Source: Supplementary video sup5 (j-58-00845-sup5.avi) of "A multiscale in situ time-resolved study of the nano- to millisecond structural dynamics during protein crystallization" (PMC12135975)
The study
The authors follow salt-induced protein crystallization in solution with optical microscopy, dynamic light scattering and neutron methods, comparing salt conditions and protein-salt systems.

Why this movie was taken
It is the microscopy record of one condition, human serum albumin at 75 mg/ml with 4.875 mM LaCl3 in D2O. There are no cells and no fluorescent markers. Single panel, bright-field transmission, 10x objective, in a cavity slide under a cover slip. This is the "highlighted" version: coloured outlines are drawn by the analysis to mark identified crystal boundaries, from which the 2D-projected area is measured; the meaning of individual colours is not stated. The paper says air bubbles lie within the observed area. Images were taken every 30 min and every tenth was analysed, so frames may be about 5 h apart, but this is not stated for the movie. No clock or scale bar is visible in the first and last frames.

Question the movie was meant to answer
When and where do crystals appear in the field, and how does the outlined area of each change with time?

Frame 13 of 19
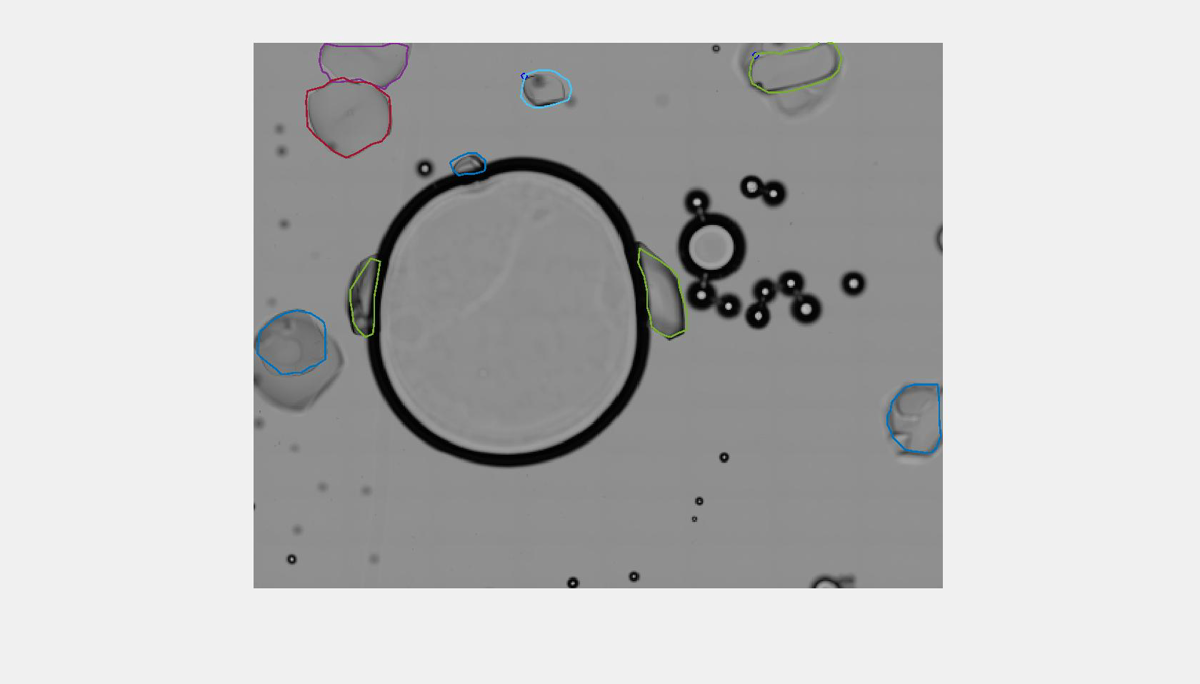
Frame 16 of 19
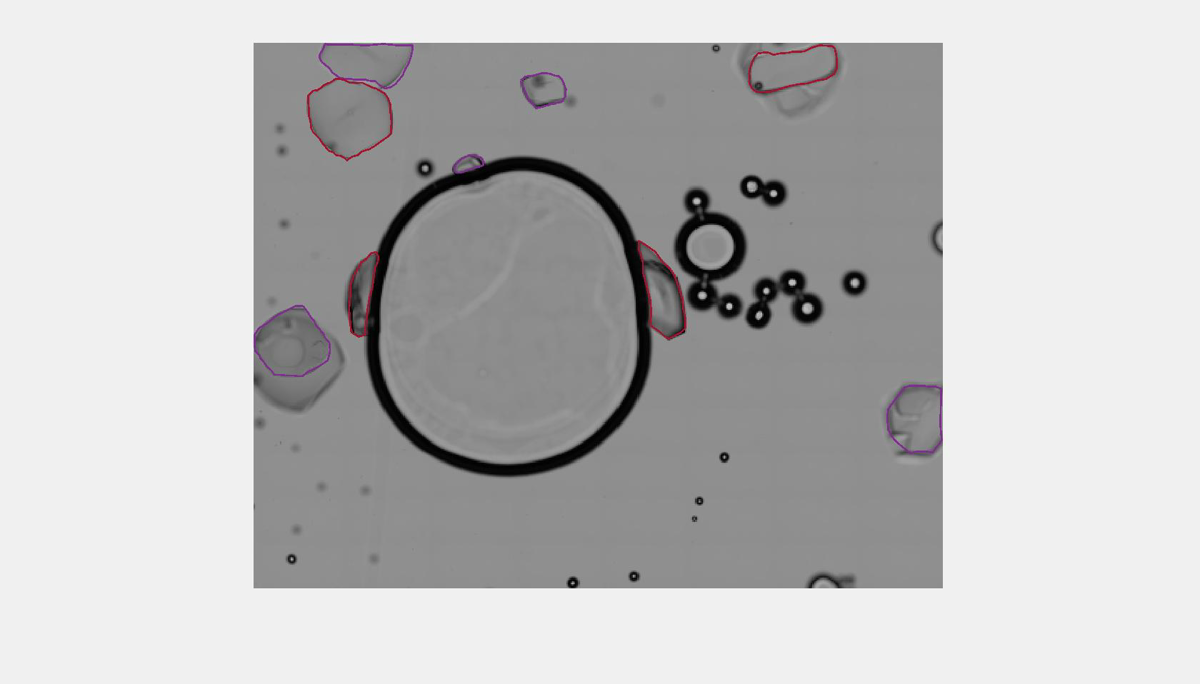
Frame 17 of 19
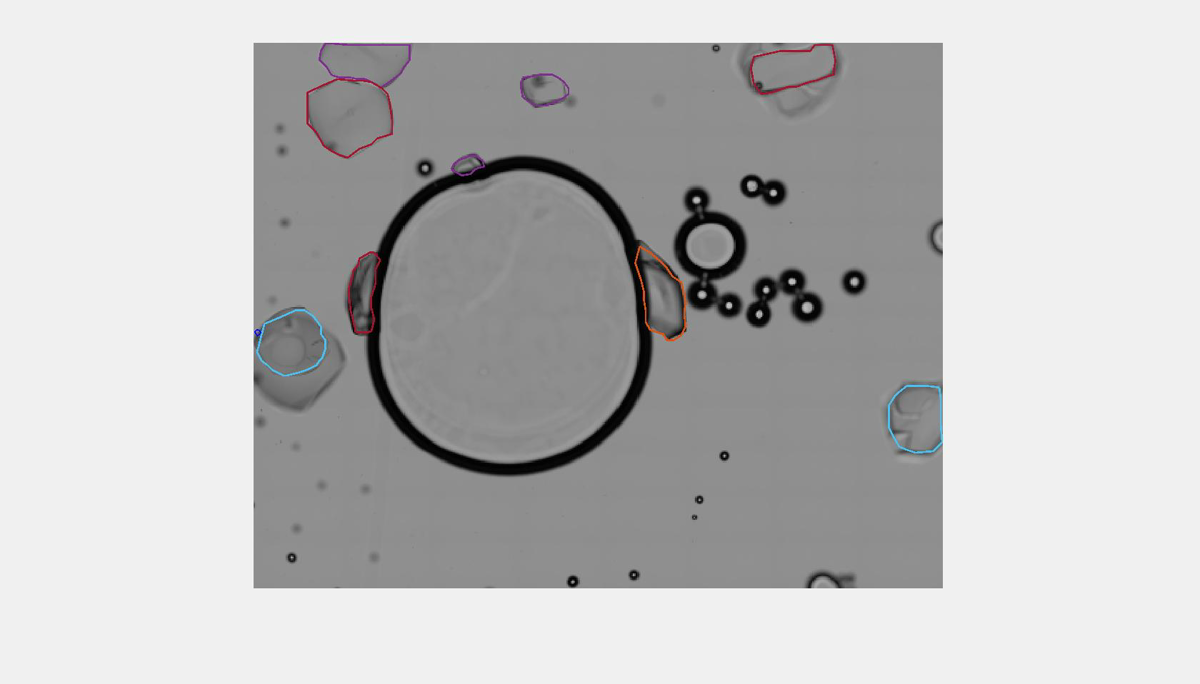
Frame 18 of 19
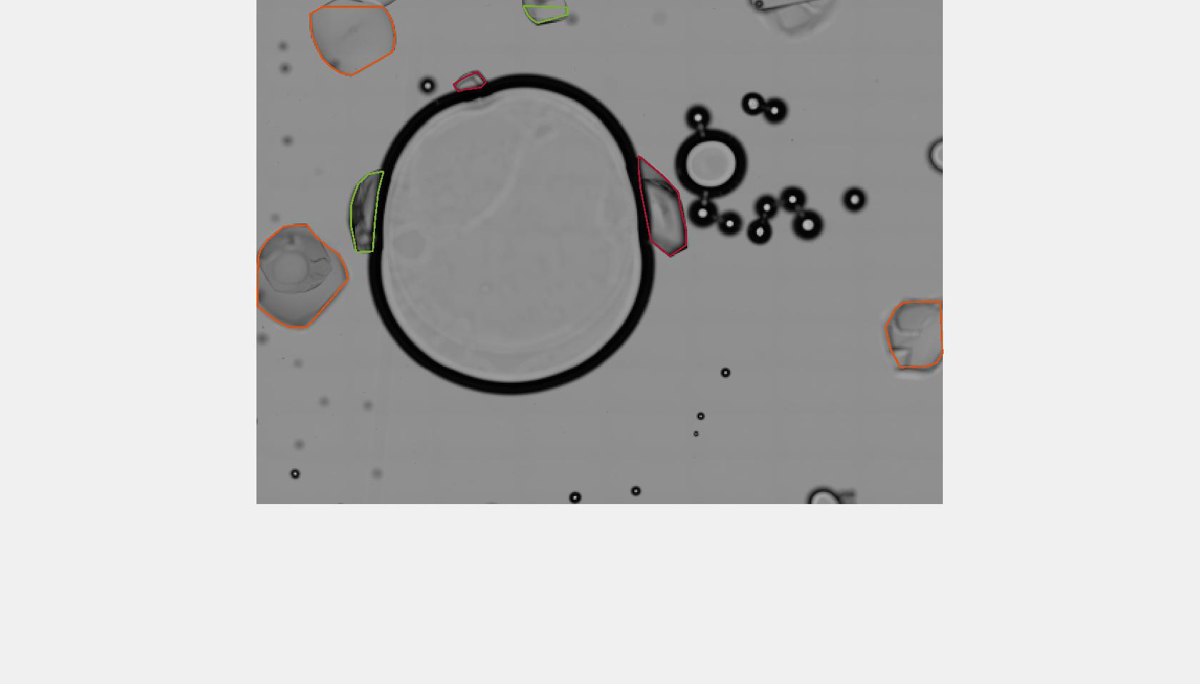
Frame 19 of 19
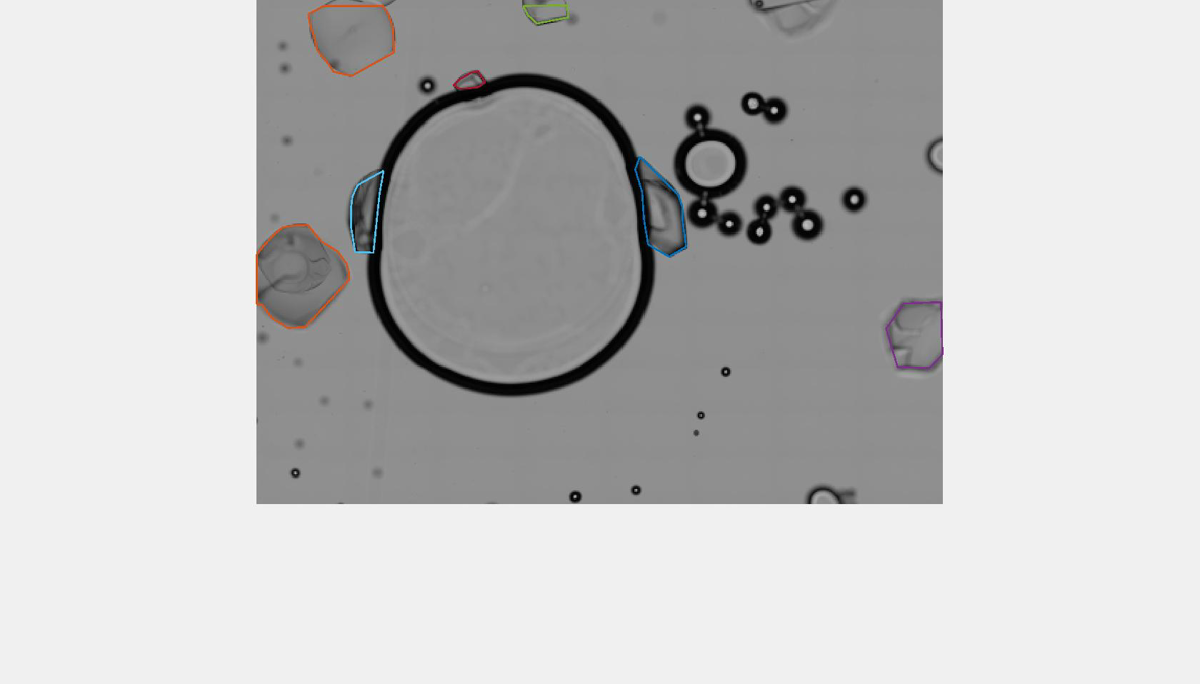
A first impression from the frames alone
Crystals develop persistent internal lines after growth slows, the bubble-contacting ones first. Dark lines cross the left-flank crystal by about frames 12-13. The right-flank crystal is clear in frame 14 and has a dark ragged band in frame 15. The left pair is clearly lined later (frames 16-19), and the right-flank crystal gains another looped line in frame 19. The lines persist while outlines barely change, which suits cracking better than growth. Possible drivers are osmotic or drying strain, or the expanding bubble loading attached crystals. Cracking in the left pair shows that contact with the large bubble is not required.

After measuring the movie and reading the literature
Protein crystals crack late, after growth levels off
In two samples, 8 of 18 albumin crystals that I could follow cracked about two and a half to four days into the recording, when growth had largely levelled off; at least four cracked within one half-hour image interval and one broke into pieces, but the cause is untested.

The decisive tests of cracking (focal stacks, polarised light, diffraction) and of its cause (sealed or bubble-free slides) cannot be run on these files. What follows is what the images show.

Protein crystals are soft, water-rich solids that can fail when the liquid around them changes. The first reader saw lines appear late inside albumin crystals and suspected cracks. All three named crystals do show them.

The highlighted movie samples about one frame in ten, so I timed events in the unmarked half-hourly movie of the same sample. The left-flank crystal is clear at frame 115 and lined at 116, about 57.5 h in. The right-flank crystal is clear to 145 and carries a ragged band at 146, about 72.5 h; its line signal jumps 2.08 against an ordinary change of 0.08, then fades somewhat. The left pair, away from the main bubble, differs: fine radial lines lengthen gradually from about 155, and a separate curved line appears at 186.

The 4.5 mM sample is the one independent repeat. A crystal on the bubble cracks between 122 and 123; another darkens at its tip at 140 and separates into displaced pieces by 149. An isolated ellipse cracks by 180. In all, 8 of 18 counted crystals crack. Onset within one interval was verified in four, and separation in one. For the others, cracking is the best reading of the lines.

The cause is untested. The first crystal to crack touches the main bubble in both samples, and 6 of 9 contacting crystals crack against 2 of 9 others. That count was by eye, is not significant, and is confounded with crystal thickness; thin plates against a mid-sized bubble stay intact. Main bubbles expand steadily without a step at the cracks, while two small bubble objects barely grow. So contact is not required, and may not matter. Solvent loss is my leading guess; bubble loading, built-in growth strain, and the H/D exchange the authors cannot exclude remain open.

The paper does not discuss cracking, although Fig. 1a and Fig. S4 display such crystals. Its area plots level off by about 50-60 h; I did not measure areas, and one edge signal keeps rising, so growth need not have stopped. Cracking during dehydration is known, as is cracking of cross-linked lysozyme crystals. What is left is a well-timed new example, and a caution that outlined area does not show whether a crystal is intact.

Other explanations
1. Main bubble loading attached crystals (about 0.25 as main driver). For: the first crack in 2 of 2 samples is in a contacting crystal; 6 of 9 contacting against 2 of 9 other crystals crack (unblinded visual count). Against: two-sided Fisher p about 0.15 by hand, not significant; left pair and isolated ellipse crack without main-bubble contact (the ellipse touches a tiny bubble); no bubble step at the cracks: the filled-area step at 146 (441 px) is absent from interior area (130 px, ordinary) and probably reflects the dark crack joining the rim. Contact is confounded with thickness or edge-on view: thin plates against a mid-sized bubble stay intact.
2. Strain built in during growth, released late (about 0.2). For: smudge at the ellipse's core from about 172-176, before its crack. Against: crystals with large rough cores do not visibly crack.
3. H/D exchange straining the lattice (about 0.15). Paper says exchange cannot be ruled out in these slides. Untested.
4. Surface steps, overlap, refraction or focus change (about 0.07). Against: one-frame onsets and, in one crystal, fragments. Remains open for the left-pair radial lines individually.
5. Overlay artefact (<0.01): lines are present in the unmarked movie.

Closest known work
Nearest opened: PMC6126552 (passages read), a review of crystal dehydration saying that in some dehydration experiments observations are impossible because crystals crack, shrink or dissolve. Same: protein crystals crack when hydration changes. Differs: deliberate dehydration. PMC5050519 (only title, abstract and start of introduction seen): cracks and shattering in cross-linked lysozyme crystals, affected by pH and crystal growth time; the trigger there is glutaraldehyde. PMC4854313 and PMC9213883: abstracts only, related mechanism. Banks et al. 2024 (cited for bubble-interface growth) was not found and not read, so it could already describe this.
Left as new: only the half-hour timing of unprovoked late cracks in HSA-LaCl3 growth slides.

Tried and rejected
Bubble-area step at crack times: the one coincidence (146) vanished with interior-only area. Automated step peaks as crack calls: rejected, since uncracked crystals score up to 113.4; the plate at 176 and the disc at 175-177 show no crack on viewing. Contact as a necessary condition: rejected by the left pair and the ellipse. Complete growth arrest: not shown; I did not measure crystal area, and the edge-darkness signal at the right-flank tip still rises from 9.7 to 14.4 over frames 100-189, so I say only that growth has largely levelled off, on the paper's area plots. Not runnable: focal stacks, polarisation, diffraction, sealed or bubble-free controls. Literature searches mostly returned metals and rubber, so absence from print is not established.

